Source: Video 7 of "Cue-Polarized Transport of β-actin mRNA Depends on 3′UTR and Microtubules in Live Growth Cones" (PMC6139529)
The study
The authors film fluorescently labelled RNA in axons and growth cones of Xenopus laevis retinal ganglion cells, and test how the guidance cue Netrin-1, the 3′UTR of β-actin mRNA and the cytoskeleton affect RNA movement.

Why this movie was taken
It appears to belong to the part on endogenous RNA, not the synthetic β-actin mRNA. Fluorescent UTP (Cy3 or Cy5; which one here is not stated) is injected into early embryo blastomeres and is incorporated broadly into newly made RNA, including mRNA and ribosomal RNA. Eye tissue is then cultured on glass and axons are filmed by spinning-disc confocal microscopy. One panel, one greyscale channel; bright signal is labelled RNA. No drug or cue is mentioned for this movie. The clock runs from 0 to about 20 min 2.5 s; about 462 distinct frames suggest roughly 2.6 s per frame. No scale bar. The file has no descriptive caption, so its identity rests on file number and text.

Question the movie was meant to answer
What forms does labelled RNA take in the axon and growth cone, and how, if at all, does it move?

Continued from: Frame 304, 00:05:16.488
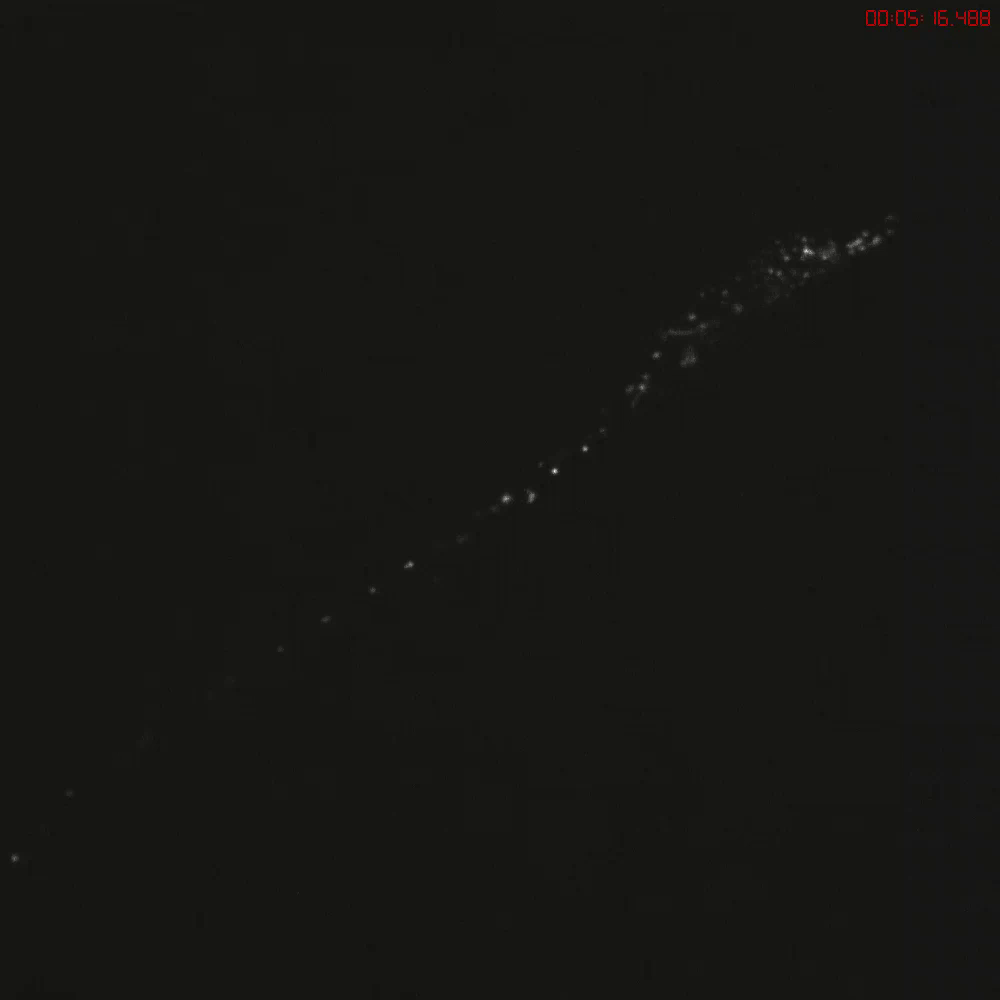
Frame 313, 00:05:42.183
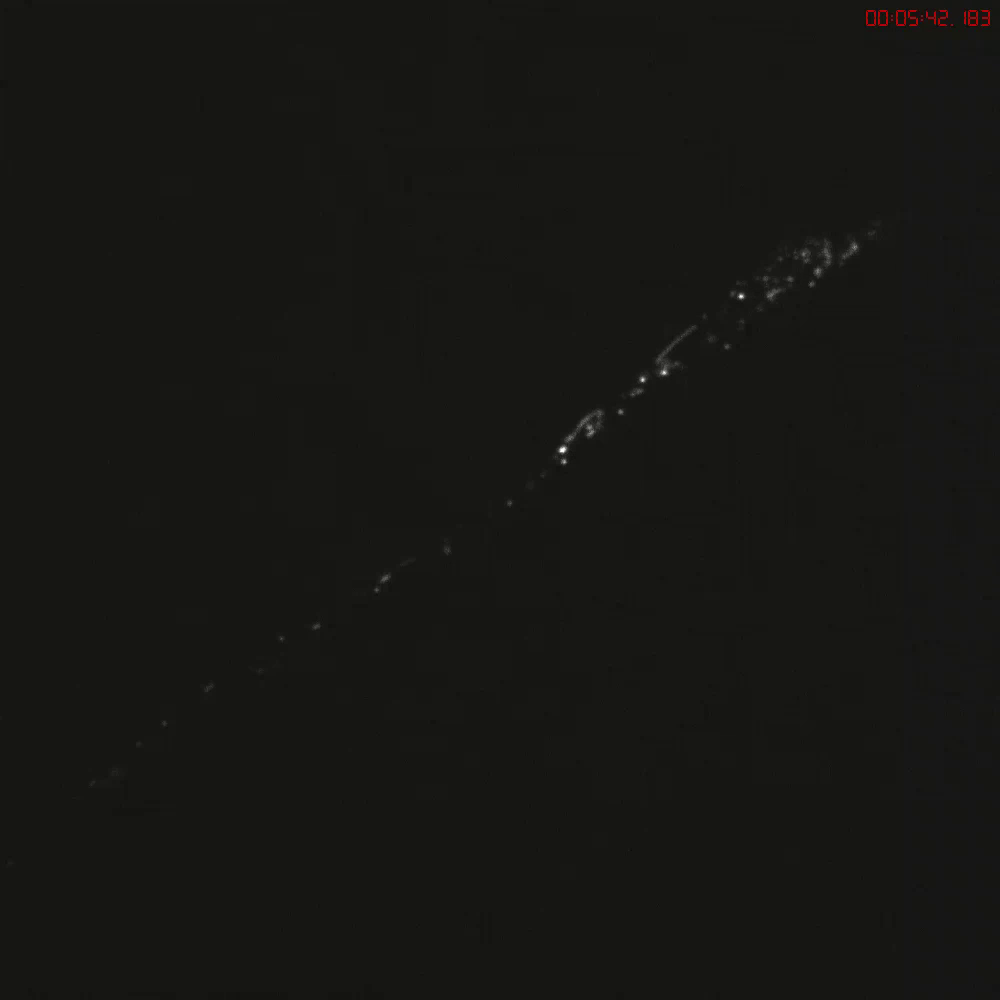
The axon has pulled its distal shaft and growth cone straighter, perhaps by a rise in tension or a change in adhesion. Its RNA follows a bent path at 5 min 18 s and a nearly straight one by 5 min 40 s; I can't see the change itself. RNA in the leading extension is now sparser and lies slightly further back, so the forward filling I described was not a lasting advance and need not mean the extension was consolidating.

The shaft now also carries a second thread, distinct from the one in the neck. Between 5 min 40 s and 5 min 42 s, a very bright body with a thread-like extension advances toward the growth cone, past a punctum that stays put, and the thread then appears longer and curved ahead of it. The neck's thread, now aligned with the axon, barely moves. Such independent motion fits separate elongated carriers, probably tubular organelles driven by kinesin, though unfolding or refocusing could contribute to the second thread's apparent lengthening.

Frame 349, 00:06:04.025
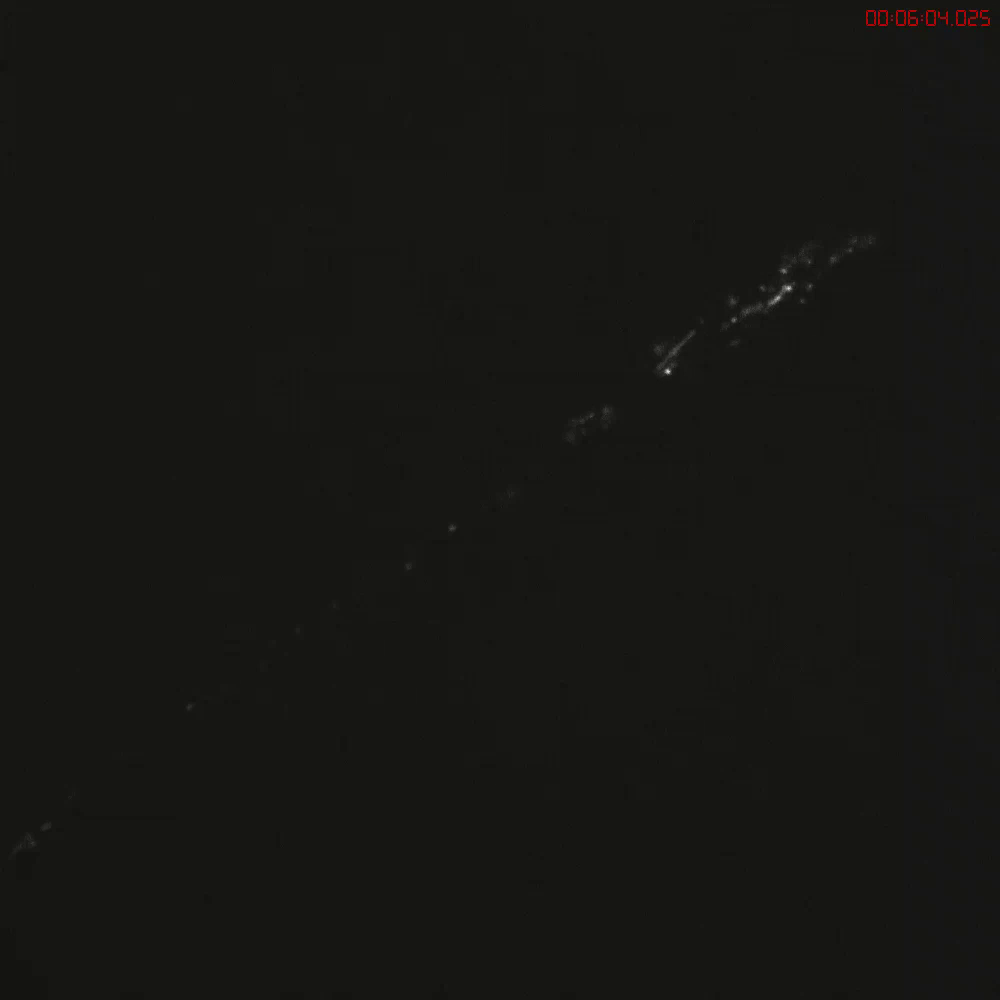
The axon is delivering a burst of RNA from its distal shaft into the neck and beyond. The very bright body probably advances quickly at first, decelerates, and reaches the proximal end of the neck's thread by about 5 min 53 s to 5 min 57 s, beside a punctum that stays put throughout. By 6 min 1 s it is no longer distinct, so it may have moved on, merged or left focus.

The shaft's own thread probably goes ahead of it. An elongated body lies just short of the neck at 5 min 44 s, a second thread lies beside the parked one at 5 min 46 s, and a hooked strand lies just beyond it at 5 min 48 s; these equal steps suggest one carrier running past another at constant speed, perhaps on a different microtubule. It is indistinct by 5 min 49 s.

Inside the growth cone, RNA then gathers along its axis, forming a bright clump by 6 min 1 s and a long, beaded streak by 6 min 4 s. The newcomer could have continued inward, or granules could have lined up on microtubules; I can't follow the link. The shaft's cluster turns hazy, probably from defocusing rather than emptying.

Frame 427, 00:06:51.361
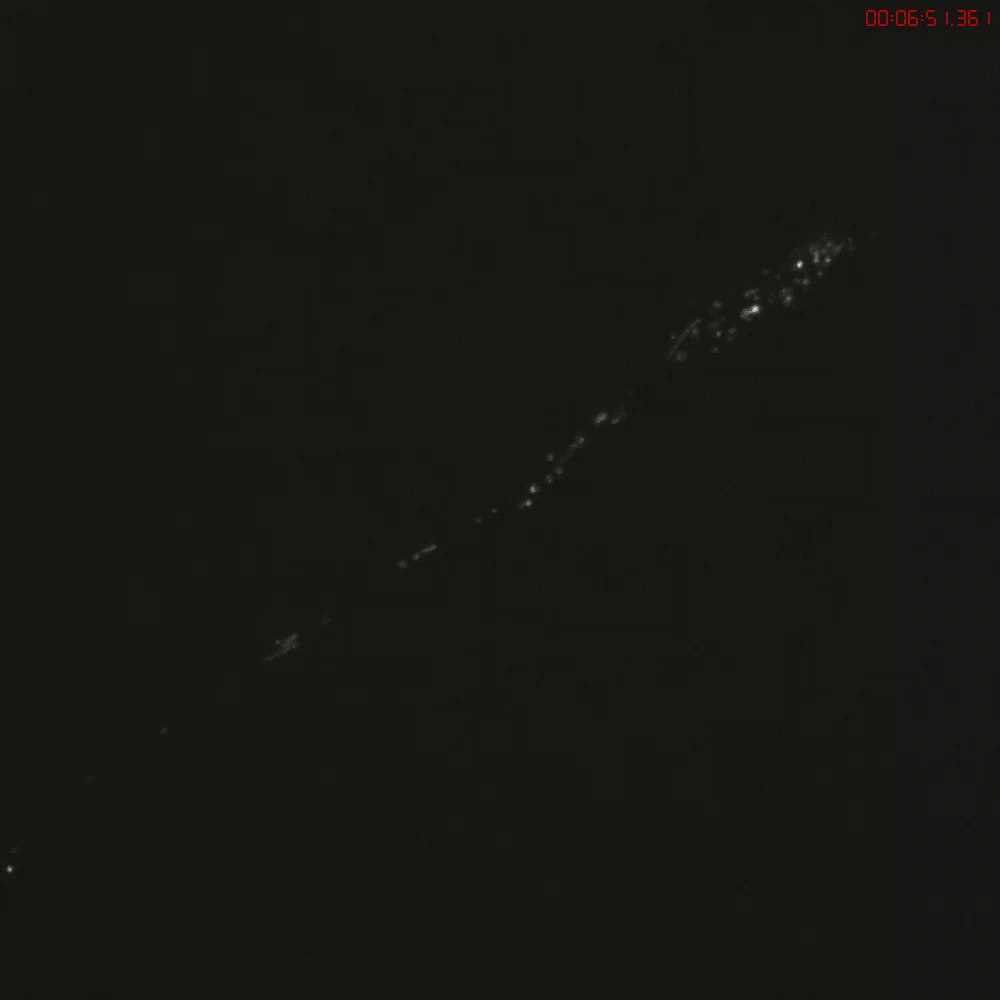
The axon is running long-range traffic in both directions at once. A very bright body enters the proximal shaft at about 6 min 6 s and reaches the distal shaft by about 6 min 28 s, covering more than four-fifths of the visible shaft in 22 s at nearly constant speed. It passes puncta that stay put, including one proximal to mid-shaft that holds throughout, so this is cargo transport and not axon sliding; kinesin would do this. It is lost among other RNA close to the neck.

From about 6 min 26 s a thread leaves the region just behind the neck and runs the other way, as dynein would carry it. It bends as it passes other bodies, is straight again in the distal shaft by 6 min 40 s, and lies just proximal to mid-shaft by 6 min 51 s. There it overlaps a short bright rod that entered from the soma side at about 6 min 42 s and came nearly twice as fast.

The neck's thread probably slips inward by 6 min 11 s, when two threads lie in the growth cone, one curved. One stays curved along one side until about 6 min 34 s, then a dim thread lies back near the neck. Bending without breaking up favours flexible tubular carriers over granule rows. The neck's bright punctum stays behind until at least 6 min 34 s, so it is tethered separately.

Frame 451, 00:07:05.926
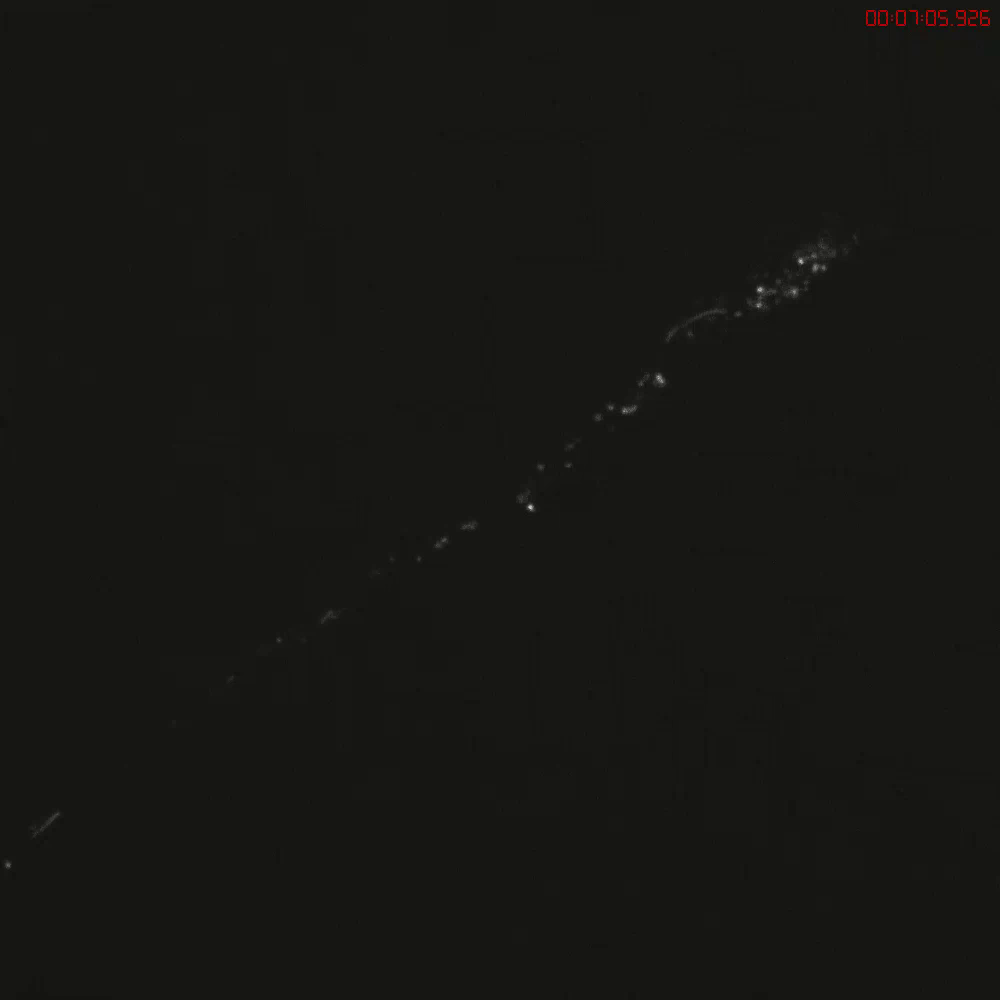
The axon moves two elongated carriers past each other along the same stretch of shaft. The short rod and the longer thread, overlapping beside a stationary punctum at 6 min 51 s, have separated by 6 min 53 s, each still heading the way it came. The overlap was therefore a crossing and not cargo held at one stop, and the two probably run on different microtubules or on different sides of a bundle.

The thread continues somaward to nearly the visible start of the axon by 7 min 6 s, fairly steadily and nearly unchanged in form. That suits a tubular organelle pulled by dynein. The rod passes puncta in the mid-shaft, probably slows between about 7 min 0 s and 7 min 4 s, then nears the neck, curved on the way, as kinesin-driven cargo would.

The thread at the growth cone's entrance stays there but becomes a clearer, longer-looking arch, by refocusing or unbending. Beyond it, a very bright clump splits into separate puncta from about 6 min 58 s, while RNA near the tip remains held.

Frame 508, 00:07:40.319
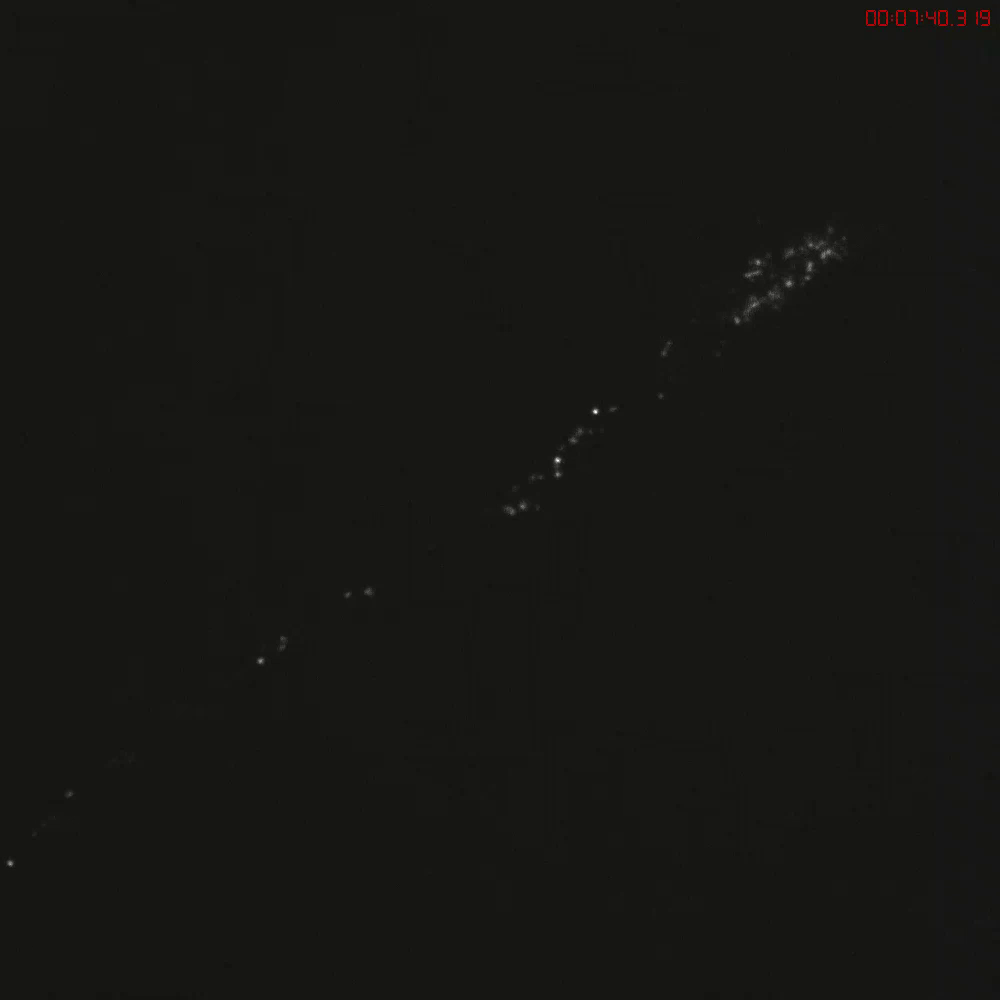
The axon is drawing its neck thread into the growth cone, bending it on the way. A short streak that reaches the neck at 7 min 10 s is probably the rod arriving from the shaft; by 7 min 11 s a shorter strand lies beside the arch, either that rod or a folded part of the first thread. At 7 min 17 s the outline resembles a hairpin. By 7 min 29 s a longer, straighter streak, probably the same material, lies further in along one side, leaving the neck nearly clear. Uneven motor pulling could buckle and then straighten a flexible organelle. By 7 min 40 s, clumps occupy its place, so it has fragmented, moved on or only looked continuous.

Growth-cone RNA now forms two rough rows, perhaps following splayed microtubule bundles. In the distal shaft, one punctum site persists, while another holds until about 7 min 29 s before rearranging, consistent with local tethering. The proximal thread is gone by 7 min 11 s, probably having continued somaward out of view. The tip and shaft dim from about 7 min 20 s and recover abruptly by 7 min 37 s, so this reflects defocus rather than RNA loss.

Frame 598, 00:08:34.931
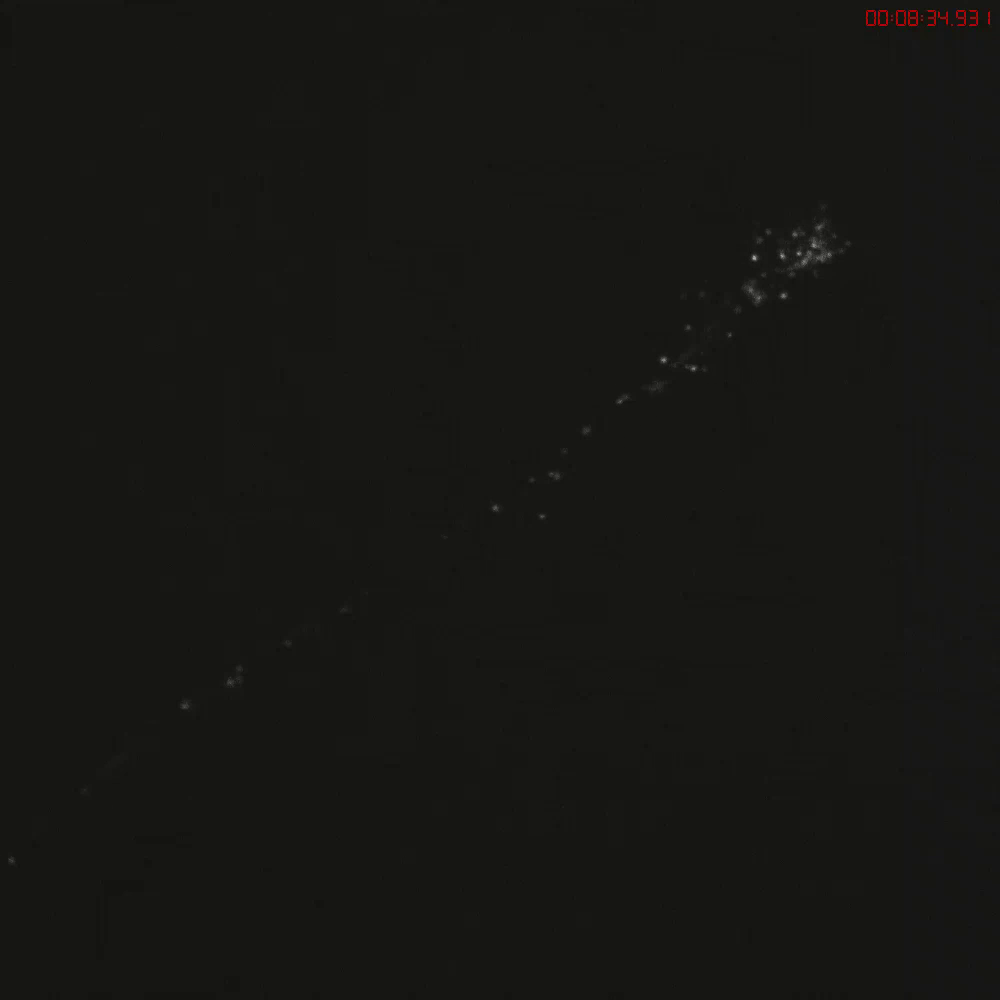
The axon is sorting RNA at different rates along its length while the growth cone redistributes its store. In the proximal shaft, a bright body runs somaward until about 8 min 0 s and then holds its place for several seconds. Behind it, a loose group of puncta probably creeps somaward for most of the interval, from the distal shaft at about 7 min 46 s across more than a third of the visible shaft by 8 min 33 s, at about a third of the speed of the thread exported earlier. Slow, loosely bunched movement suggests dynein runs broken by pauses. In the distal shaft, two puncta sites hold nearly still throughout, while a bright punctum ahead of them creeps toward the growth cone in short advances, far slower than earlier runs. Because its neighbours stay put, this isn't the whole axon sliding; brief motor engagements between pauses would explain it.

Inside the growth cone, a bright clump near the tip at 7 min 50 s to 7 min 59 s loosens into separate puncta. The two rows vanish, so they weren't lasting tracks for RNA. Instead, a tip crowd lies ahead of a cluster held at the base for about 45 s, suggesting separate retention sites. A faint thread occupies the neck from about 7 min 59 s, either the earlier carrier, returned or refocused, or another.

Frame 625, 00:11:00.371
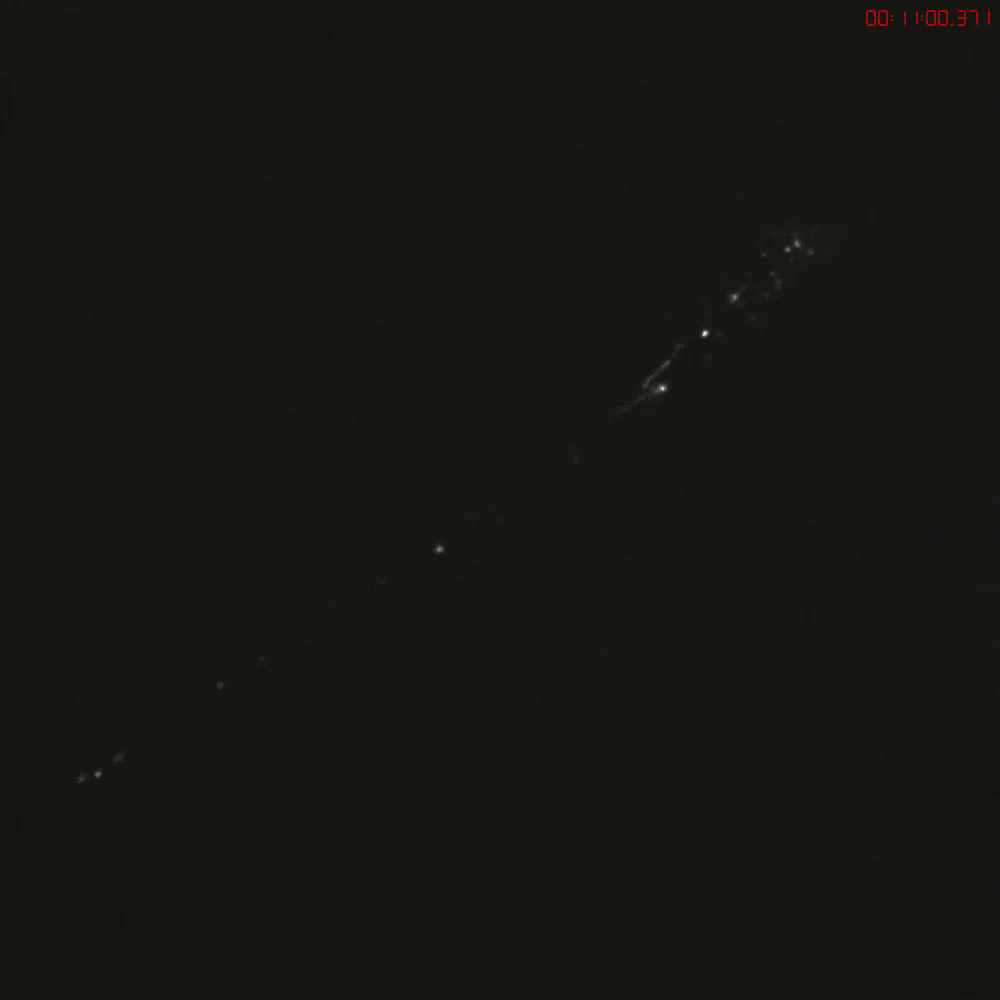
The axon still imports RNA while its neck thread backs up, but by 11 min its tip holds far less visible RNA. An elongated body in the proximal shaft advances about a sixth of the visible shaft between 8 min 41 s and 8 min 46 s, probably by kinesin. Meanwhile the neck's thread, now sharp, creeps somaward with its shape nearly intact, as a single flexible carrier would.

After a gap of more than two minutes, the crowd at the tip is sparse and hazy, while two very bright bodies and two threads occupy the neck. RNA may have been exported or stalled there, but the growth cone may also have lifted from focus or bleached, so I can't call this a loss.

In the last 2 s, one neck thread goes from hooked to straighter and reaches further inward, and the leading bright body advances. The other, at the tip of the second thread, stays put. A shaft punctum shifts slightly somaward, so neighbouring cargoes remain independently driven or tethered.

